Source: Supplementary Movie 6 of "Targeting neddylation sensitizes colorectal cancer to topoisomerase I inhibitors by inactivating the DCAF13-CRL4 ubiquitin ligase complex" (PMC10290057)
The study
The authors combine drugs in human colorectal cancer cells and ask how blocking neddylation (attachment of the small protein NEDD8) affects the handling of topoisomerase I (TOP1), a nuclear enzyme that relaxes DNA, when cells are given a TOP1 inhibitor.

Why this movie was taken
It is one of eight films comparing drug treatments. A live cell expressing TOP1-HaloTag was filmed after 2 h with SN38 (TOP1 inhibitor), pevonedistat (PEV, blocks neddylation) and TAK243 (blocks the ubiquitin-activating enzyme). The other films show vehicle, SN38 alone, and SN38 with other inhibitor combinations. Spots are fluorescent TOP1-HaloTag molecules, shown in yellow-green; the dye is not named. Single panel, wide-field with inclined laser illumination, 100x objective. The printed clock runs from 0.00 to 9.98 s over 500 frames, about 20 ms apart. No scale bar. The paper says HCT116 cells; the movie legend mentions both U2OS and HCT116.

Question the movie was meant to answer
How many TOP1 molecules are visible, and how does each move, when both inhibitors are given with SN38?

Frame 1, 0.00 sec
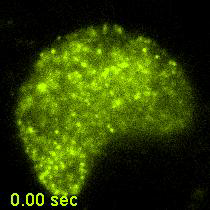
The glowing body is most likely the nucleus of a single human cancer cell, since TOP1 is a nuclear enzyme; a deep indentation gives it a bent, two-lobed outline. TOP1 relieves the twisting that transcription and replication build up in DNA: it nicks one strand, stays covalently attached while the DNA swivels, then reseals the nick and leaves. SN38 slips into the nick and blocks resealing, so TOP1 becomes trapped on DNA. In U2OS cells, 2 h of the related drug camptothecin immobilised most TOP1-HaloTag molecules and nearly halved their number, a loss that proteasome inhibition prevented (PMC8373905). Pevonedistat disables the cullin-RING ubiquitin ligases, which need NEDD8, while TAK243 stops ubiquitin activation upstream of most ligases. The experiment asks whether TOP1 then persists, and whether it stays put or roams.

After 2 h in all three drugs, TOP1-HaloTag is still abundant: dozens of discrete spots, crowded in the narrow lower lobe and along the nuclear edge, sit on a diffuse haze. The haze probably combines TOP1 diffusing too fast to resolve in one exposure with molecules out of focus. The broader bright patches in the upper lobe may hold several molecules each, perhaps at nucleoli or dense chromatin, but TOP1 above or below focus would also look broad. One frame cannot separate trapped TOP1 from mobile TOP1; spots that hold position will be the test.

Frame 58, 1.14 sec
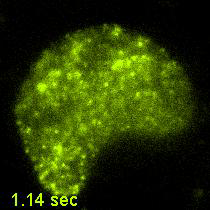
TOP1 now separates into at least two behaviours. Some of it is held in place: the large bright focus at the left of the upper lobe, the paired spots beside it and several spots along the left margin and narrow-lobe rim keep their positions for the whole 1.14 s. Freely diffusing protein would leave such a small area within tens of milliseconds, so this TOP1 is probably bound to chromatin, as expected for enzyme trapped by SN38. Rapid replacement at the same sites, or binding without covalent trapping, could look similar.

Other TOP1 is less settled. The elongated patch in the central upper lobe reshapes within 0.2 s and keeps changing, while a patch below it disappears, returns and is gone again, suggesting molecules moving, exchanging or crossing the focal plane. Such quick remodelling argues against my earlier idea that these patches mark nucleoli or dense chromatin. The haze dims slightly, more likely from bleaching than from TOP1 degradation in one second.

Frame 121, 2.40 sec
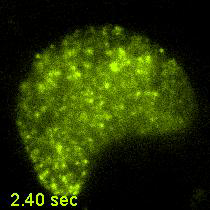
TOP1 keeps the same split, held and exchanging, with dozens of spots still visible. The small spot mid-nucleus, its neighbour just below and the pair in the left of the upper lobe stay within about a spot's width of their positions from 1.14 to 2.40 s, strengthening the case for chromatin-bound TOP1. At the right of the upper lobe, a short row of three TOP1 spots also holds; all three were already there in the first half second, so the row is long-lived binding that becomes easier to see as the haze fades. The large left focus also stays put but loses about a quarter of its contrast between about 2.1 and 2.4 s; some of its molecules have probably bleached, left or drifted out of focus.

In the central upper lobe, the elongated patch has broken up by 1.36 s. A compact patch then forms nearby and is brightest at 2.40 s, while another near the upper edge shows at 1.56 s and is gone by 1.76 s. TOP1 keeps concentrating in this one district, as a fixed compartment such as dense chromatin would if it held exchanging TOP1.

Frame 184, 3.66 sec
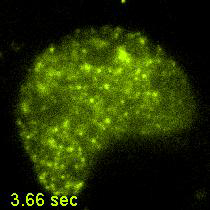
TOP1 molecules bound at fixed sites outlast the dense patches around them. The mid-nucleus spot, its neighbour just below and the right end of the short row in the upper lobe keep their places to within about a spot's width. The first two have now held for at least 2.5 s, which supports chromatin-bound, probably SN38-trapped TOP1, though position alone cannot prove a covalent link.

The patches turn over faster. In the central upper lobe, the compact patch shrinks by 2.82 s and has largely gone by 3.44 s, while TOP1 builds up just above it from 3.24 s and forms the brightest patch by 3.44–3.66 s. The cluster to their left also fades by about half, whereas a spot between them, already present at 2.40 s, brightens in the next 0.1–0.2 s and then persists. Exchange among neighbouring binding sites could explain this, as could chromatin moving in depth. Some patches border a dim pocket, possibly a nucleolus; in other cells camptothecin, a related inhibitor, drives TOP1 out of nucleoli.

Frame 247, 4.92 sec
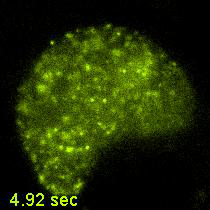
Bound TOP1 is now losing individual sites while others hold or fill, so immobile does not mean permanently visible. The mid-nucleus spot weakens slightly from about 4.0 s and is then lost abruptly at 4.6 s, without any visible drift to the side. Its neighbour just below stays in place throughout, for at least 3.8 s in all, and at 4.80 s a second spot appears in one step right beside it, making a side-by-side pair. That makes a shift of the whole focal plane unlikely, leaving bleaching, release from DNA, or local chromatin movement in depth for the loss, and new binding or a move into focus for the gain. A stably trapped molecule can vanish by bleaching, so this loss does not show that the complex was repaired.

The large left focus, the dimmed cluster left of the central patches and the sharper spot between that cluster and the patches also persist. The brightest central patch, by contrast, shrinks by 4.08 s and has broken up by 4.28 s, again fitting exchangeable TOP1. In the narrow lobe, a spot present from 4.50 s holds to 4.92 s beside longer-lived spots, probably newly bound or newly in focus TOP1.

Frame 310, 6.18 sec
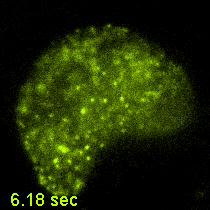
TOP1 keeps binding new sites while older sites hold or empty, so the spot population is being replaced rather than simply running down. The side-by-side pair mid-nucleus holds position through 6.18 s; its left member is the same spot that lay just below the lost mid-nucleus one, so TOP1 has now marked that site for at least 5 s. A spot near the narrow lobe's inner edge also holds, the behaviour expected of SN38-trapped enzyme. A third spot lights in one step beside the pair at about 5.28 s and stays. Below the pair, TOP1 shows as a faint spot from about 5.0 s, a loose patch by 5.76 s and a compact bright focus by 6.18 s, perhaps several molecules settling on neighbouring DNA, or chromatin rising into focus.

Elsewhere sites empty. The spot between the left cluster and the central patches is lost between 5.0 and 5.5 s, and the spots beside the large left focus fade, while the focus itself drops in brightness at about 5.2 s; bleaching or release would both fit. In the narrow lobe, the brightest patch builds at one site by 5.56 s, then at another just below by 5.96 s, while the inner-edge spot stays put, so the whole lobe is not shifting. Dozens of spots remain.

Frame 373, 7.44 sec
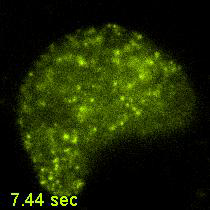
TOP1 keeps its divided behaviour, and the row of three mid-nucleus spots shows how bound molecules are lost. All three sit still, apart from brief flicker, until about 7.36 s, when the middle one goes in one step, with no dimming beforehand and no sideways drift, while both outer spots hold. An abrupt loss at a fixed place suggests one or a few molecules that bleached or let go of DNA; bleaching could hide a complex that is still trapped.

Denser sites behave differently. The large left focus, steady since about 5.4 s, loses roughly half its remaining contrast between 6.4 and 6.8 s without moving, so TOP1 there is being lost a portion at a time. The compact focus below the row widens into two touching spots by 6.40 s, brightens again by 7.02 s and is a loose patch at 7.44 s, which supports several molecules sharing the site over one settled complex.

In the narrow lobe, two inner-edge TOP1 spots are lost abruptly at about 6.8 and 6.9 s, whereas two spots deeper in the lobe persist. Near the lobe's base a focus brightens sharply at about 6.9 s and holds to 7.44 s, at the place where a patch had peaked at 5.56 s; TOP1 is probably reoccupying a favoured site there.

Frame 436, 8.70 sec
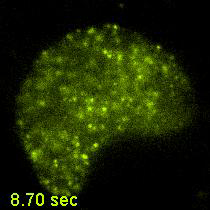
TOP1 is still being held at some sites while its denser accumulations empty. The left member of the former mid-nucleus row is undimmed at 8.70 s, having marked the same site for more than 7.5 s, the behaviour expected of SN38-trapped enzyme. The right member also keeps its place, but its signal halves in one step at about 7.7 s, so it probably held two molecules and one bleached or left. The two deeper narrow-lobe spots also hold. A compact cluster left of the central patches, formed only at about 6.2 s, shifts and narrows from 7.86 s, and its core then vanishes within about 0.1 s near 8.1 s. Such a joint loss fits a broad, out-of-focus molecule bleaching, or chromatin moving in depth, as well as it fits several molecules leaving.

Below the row, TOP1 appears as a string of spots at 7.86 s, becomes diffuse by 8.28 s, then forms two foci at different positions by 8.70 s, so this region keeps exchanging or refocusing molecules.

A spot on the upper-right nuclear edge stays fixed from about 7.9 s, and one at the inner bend from 8.3 s, probably new binding. Bright foci that appear along the narrow lobe's margins at about 8.54 and 8.66 s are too recent to call bound.

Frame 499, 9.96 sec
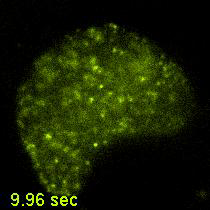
TOP1 ends the film as it began, part held and part exchanging. The longest-held site is the mid-nucleus spot that was once the left end of the row: TOP1 marks that place without a visible break for almost 9 s, and it is not dimmer at 9.96 s, although one molecule replaced by another within an exposure or two would look the same. The spot at the inner bend stays fixed from 8.3 to 9.96 s, so it was more than a passing molecule, and spots on the upper edge and deep in the narrow lobe also hold, with some flicker. A further mid-nucleus spot appears at about 9.06 s and stays put, probably TOP1 newly bound to DNA. Of the two narrow-lobe margin foci seen at 8.70 s, the outer one settles to about half strength and holds to the end. This fits SN38 trapping, although immobility cannot prove a covalent link.

Elsewhere, occupancy is brief. The two foci below the former row are gone by 8.92 s, the upper-right edge spot is lost in one step at about 8.9 s, and the other narrow-lobe margin focus goes at about 9.26 s. Bleaching, release or movement in depth could each explain this.

Dozens of TOP1 spots remain over a haze that has dimmed a little more. Ten seconds is probably too short to see degradation, so any effect of blocking neddylation and ubiquitin activation must come from comparing spot numbers and motion with the other films.

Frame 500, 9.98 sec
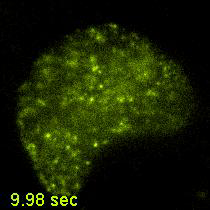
TOP1 does not change its overall behaviour in this last 20 ms, but two successive exposures show the split between held and passing molecules directly. About three quarters of the clear spots are found again at the same place. The sharp mid-nucleus spots and the inner-bend spot are among them, and have stayed put for a second or more, as expected of chromatin-bound, probably SN38-trapped enzyme. The bright spot at the base of the narrow lobe also carries over, but it lit up only about 0.1 s earlier, so it is too recent to call bound.

Other TOP1 signals do not carry over. A bright spot in the right of the upper lobe, seen in a single exposure, is lost while a weaker one appears close by, which could be one molecule hopping. One mid-nucleus spot is lost and another weakens by half. In untreated U2OS cells, mobile TOP1-HaloTag molecules make tracked jumps of 0.1 to 1.2 µm (PMC8373905), so some of these may be diffusing TOP1 caught briefly. Dye blinking or noise would look the same, and with no later frame none can be called binding or release. Single-frame spot counts would therefore overstate bound TOP1; persistence is the better measure to compare across treatments.

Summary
TOP1 relieves DNA twisting by nicking one strand, holding on covalently and resealing. SN38 blocks resealing, so TOP1 stays trapped on DNA. Pevonedistat and TAK243 should block ubiquitin tagging; in other work the ubiquitin–proteasome pathway helps clear trapped TOP1 (PMC8373905). In this single nucleus, after 2 h in all three drugs, dozens of TOP1 spots sit on a diffuse haze at 0.00 s. Some TOP1 holds position for seconds, probably bound to chromatin: one mid-nucleus site is lit from about 0.5 s to the end without dimming, and the inner-bend spot holds from 8.3 s. The large left focus stays put but loses signal in portions, at about 2.2, 5.2 and 6.5 s, and is faint by 8 s. Elsewhere TOP1 accumulates and disperses: the central patches re-form between 1.36 and 3.66 s, then break up by 4.28 s. New spots appear as others vanish, several in one step (4.6, 7.36 and 8.9 s). The mean nuclear signal falls by about half over the film, probably mostly from bleaching, but the number of distinct spots does not fall. The nucleus does not drift, so whole-nucleus movement cannot explain the local turnover.

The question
Partly. About 30–40 TOP1 spots stand out per frame at one fixed threshold, and other thresholds give roughly 10 to 100; patches may hold several molecules and the haze hides fast ones, so no exact molecule count is possible. Motion falls into two visible classes: spots that stay within about a spot's width for one to several seconds, and signals that change or vanish within tens to hundreds of milliseconds. Here about 40–55% of spot detections belong to stays of 1 s or more. Measured the same way, the vehicle film gives about 20%, SN38 alone 55–60%, SN38 with pevonedistat 55–65%, and SN38 with TAK243 60–75%. So held TOP1 is commoner here than in the vehicle cell, as trapping predicts, but brief binding of a second or more also occurs without drug, and this cell does not exceed SN38 alone. With one cell per film, differing brightness and bleaching, this cannot show whether the inhibitors increased the amount of trapped TOP1. I could not follow the fast molecules' paths.

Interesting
First, TOP1 occupies a short row in the right of the upper lobe from the first half second; its left spot is lost at about 4 s, but the other two stay above background to the end. This could be a favoured DNA region, such as an active gene cluster, or a few long-trapped molecules. Persistence: fairly sure; cause: low confidence. Sparse two-dye HaloTag labelling with a transcription marker would test it.

Second, a dim pocket below the large left focus stays darker than the rest of the upper lobe for most of the film, and may be a nucleolus that TOP1 has left, as seen with camptothecin in other cells. The more striking pocket at 6.18 s is not stable: that place was bright at the start. Confidence is low, because depth also changes the haze. A live nucleolar marker, filmed before and after SN38, would decide.

Third, some sharp spots vanish in one step (7.36 s), one halves in one step (about 7.7 s), and the large left focus falls in several drops, suggesting single molecules beside multi-TOP1 sites. Confidence is moderate, because out-of-focus molecules also look broad. Step-counting against fixed-cell bleaching controls, and a catalytically dead TOP1, would separate bleaching, release and covalent trapping.

